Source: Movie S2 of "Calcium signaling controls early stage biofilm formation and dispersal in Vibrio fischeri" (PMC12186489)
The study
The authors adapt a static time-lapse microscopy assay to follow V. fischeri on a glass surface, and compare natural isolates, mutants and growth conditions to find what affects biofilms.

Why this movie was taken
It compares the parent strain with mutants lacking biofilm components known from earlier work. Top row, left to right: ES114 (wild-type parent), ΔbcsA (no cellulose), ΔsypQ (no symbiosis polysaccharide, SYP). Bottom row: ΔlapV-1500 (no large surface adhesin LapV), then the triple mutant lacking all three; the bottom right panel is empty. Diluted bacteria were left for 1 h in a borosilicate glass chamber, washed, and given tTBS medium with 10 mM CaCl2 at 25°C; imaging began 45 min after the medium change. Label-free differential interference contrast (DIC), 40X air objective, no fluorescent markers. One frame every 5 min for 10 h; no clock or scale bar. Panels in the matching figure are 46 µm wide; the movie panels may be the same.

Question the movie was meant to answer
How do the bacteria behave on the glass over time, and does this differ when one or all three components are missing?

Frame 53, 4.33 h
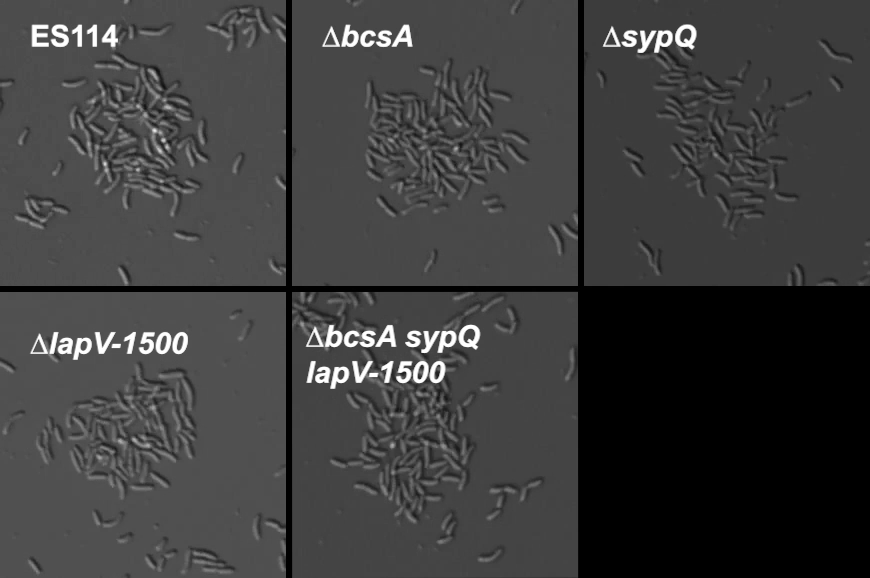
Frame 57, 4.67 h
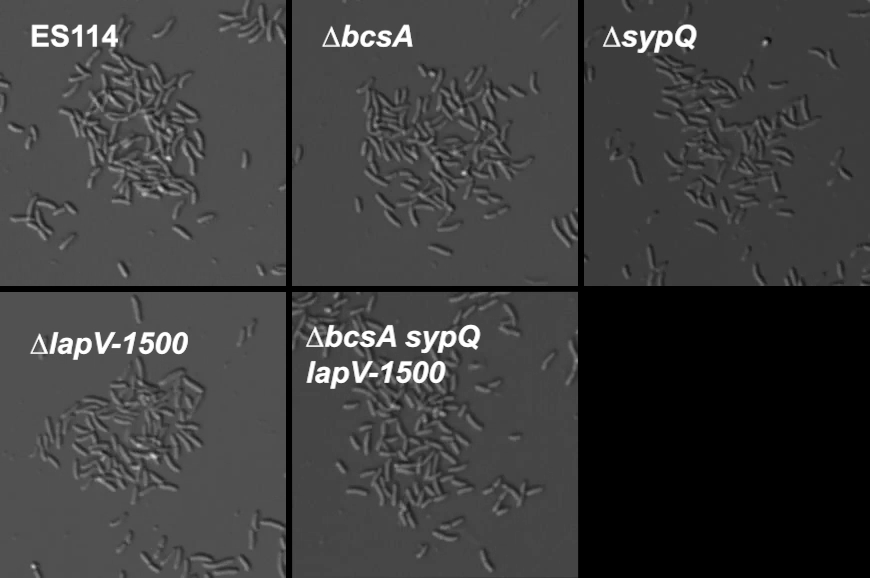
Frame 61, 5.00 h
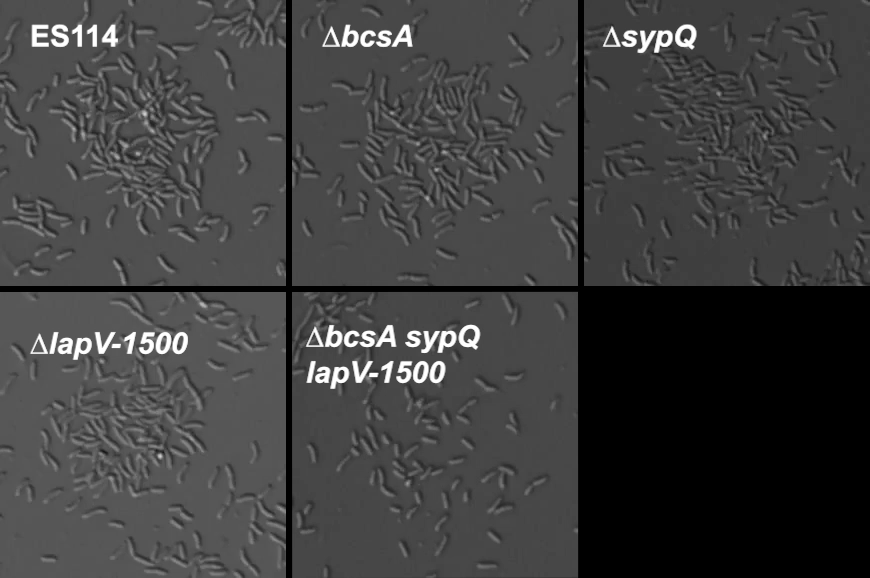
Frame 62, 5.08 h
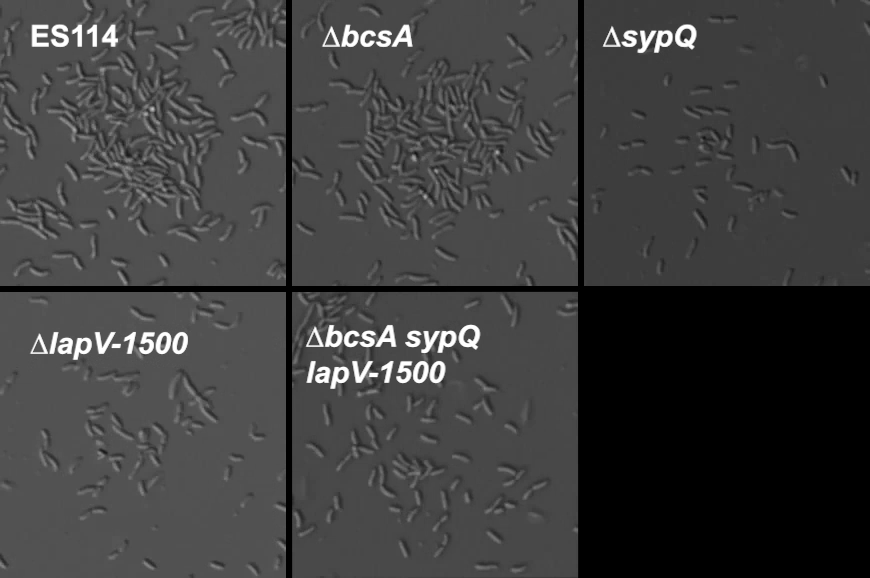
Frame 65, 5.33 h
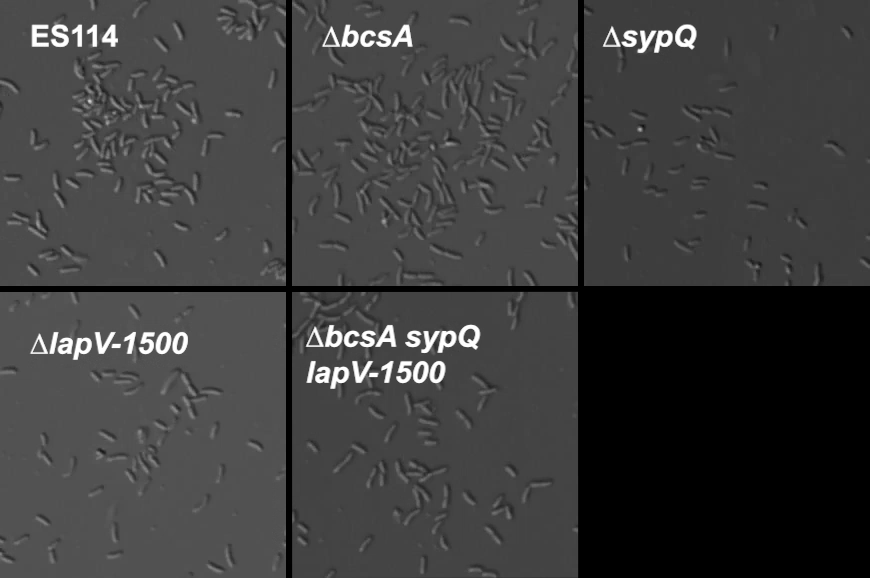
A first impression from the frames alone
Near-synchronous mass release that needs none of cellulose, SYP or LapV. Seen in frames: clusters are crowded at 4.83-5.00 h. The triple mutant then thins by 4.92 h, ΔsypQ and ΔlapV-1500 lose most cells between 5.00 and 5.08 h, ES114 loses roughly half by 5.25 h, and ΔbcsA is sparse by 5.42 h. Losses this large between consecutive 5-min frames cannot come from death or slower division, so cells detach. Because the triple mutant does it too, shedding LapV or degrading cellulose or SYP cannot be the common trigger (inference). The release may instead be an active switch, such as motility onset or loss of an unidentified adhesin, driven by a medium-wide signal such as oxygen, nutrient, pH or c-di-GMP decline. The strains must have grown as separate cultures, so one mechanical jolt is less likely, though not excluded.

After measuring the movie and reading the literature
Bacteria leave glass together without known glues
Small colonies of Vibrio fischeri let go of the glass at about 5 hours in all five strain fields of this movie, including one strain missing three known biofilm components, a real result that the source paper already reports and plots.

For five hours each group of Vibrio fischeri grows on the glass as a flat, loosening cluster; then most cells leave. This happens in 5 of 5 strain panels, one field each. Cover peaks at 4.83 h in the triple mutant, 5.00 h in ΔsypQ and ΔlapV, 5.08 h in ES114 and 5.25 h in ΔbcsA, and falls below half within 5 to 20 min. ΔsypQ drops from 41.6% to 12.6% between consecutive frames. Beforehand 3-8% of cell pixels vanish per frame; at release 29-65% do, and the same measure catches the known EGTA release. Leftover cells stay in place and panels differ in timing, so a jolt, focus change or splice does not explain it. Release is incomplete: 20-44% of peak cover remains after half an hour, and one ES114 group persists.

In the five other movies opened, 8 of 8 ES114 panels at 10 mM calcium lose cover between about 4.5 and 5.4 h, though less sharply in S1 and S3. ΔlapG and the autoinducer-null strain do so too. It is later at 20 mM calcium and absent by 10 h at 40 mM.

The reader's logic holds: a strain lacking cellulose, SYP and LapV disperses, so none is required. What triggers release is untested; no c-di-GMP, motility, oxygen or nutrient reading exists in this movie. The best inference is regulated dispersal through an unidentified adhesion system with falling c-di-GMP from the calcium sensor CasA, as the paper's casA deletion and overexpression suggest. Oxygen or nutrient loss is a possible cue, since oxygen removal disperses Pseudomonas aggregates, but cover at release varies from about 23% to 49% and fuller fields do not consistently go first. Calcium loss alone is a poor trigger: the EGTA field shows a second release at 6.6-6.8 h.

The finding is already in print. The abstract gives a rapid coordinated dispersal at about 5 h with no role for polysaccharides, the results give the triple mutant's 5-20 min lead in each replicate, and Fig 2C and Fig S2 plot it. Fig S2A also shows that the order among single mutants changes between days. The discussion already proposes other adhesins and a c-di-GMP fall.

One side observation is uncommented in the text I read: cells settle faster just before release in 11 of 16 panels, most clearly in the EGTA field. But cover exceeds extrapolated growth in only 8 of 17 panels, and not in the triple mutant, so I give it little weight.

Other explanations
1. Oxygen or nutrient depletion as the upstream cue (about 40%; compatible with the best explanation). For: coordinated across biofilms; independent of the three autoinducers; oxygen removal disperses P. aeruginosa aggregates almost at once. Against: nothing measured; cover at release ranges from about 23% to 49% among panels releasing near 5 h, the fuller 1-h calcium panel released later than the calcium-at-start panel, and densely covered KB2B1 did not drop. Field cover is not well density, so this weakens but does not exclude it.
2. Mechanical jolt, focus loss or splice (below 3%). Against: panels release up to 25 min apart, timing differs between days, residual cells in place, perfect focus used. No stage log was available.
3. LapG cleavage of LapV, or polysaccharide degradation, as the necessary cause (below 3%). Against: the triple mutant releases; ΔlapG releases, though the paper finds larger patches left in ΔlapG, so LapG contributes a little.
4. Known autoinducers (below 5%). Against: the null strain releases (paper).
5. Death or lysis (below 3%). Against: cells go missing rather than leaving ghosts, and cover rises again by 9-10 h. No viability stain.

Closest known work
PMC12186489 (opened, the source) is the nearest: same event, same movie, same conclusion that the three components are not needed. Left as new: nothing in the observation; only oxygen, pH or nutrient named as possible cues, untested.
PMC7768729 (opened, passages): V. cholerae dispersal needs signalling, LapG and RbmB, and CheY3; slower (peak 8-9 h, done by 12-13 h), about 55% of biomass stays without LapG.
PMC2677461 (opened, passages): P. aeruginosa disperses on carbon, nitrogen or oxygen limitation, with a c-di-GMP drop; different species and matrix.
PMC8576532 (opened, passages): calcium through CasA raises c-di-GMP and inhibits motility in V. fischeri; no dispersal time-lapse in the passages read.
PMC5741744 (abstract only): P. putida starvation dispersal through BifA, LapD, LapG and LapA; a LapG route, unlike here.
PMC10617509 (abstract only): respiratory inhibitors trigger P. aeruginosa dispersal.

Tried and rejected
Jolt, focus loss or splice: rejected. One event shared by all panels: rejected, peaks differ by up to 25 min. Calcium exhaustion as sole natural trigger: disfavoured by the second release after EGTA. A fixed cover threshold for release: not supported, about 23-49% at 10 mM Ca. Pre-release surge as a general rule: rejected, fails the growth test in 9 of 17 panels. Cluster-versus-outlier split: unreliable once they merge. MJ11's second rise at 6.6 h is scattered cells, not a new cluster.

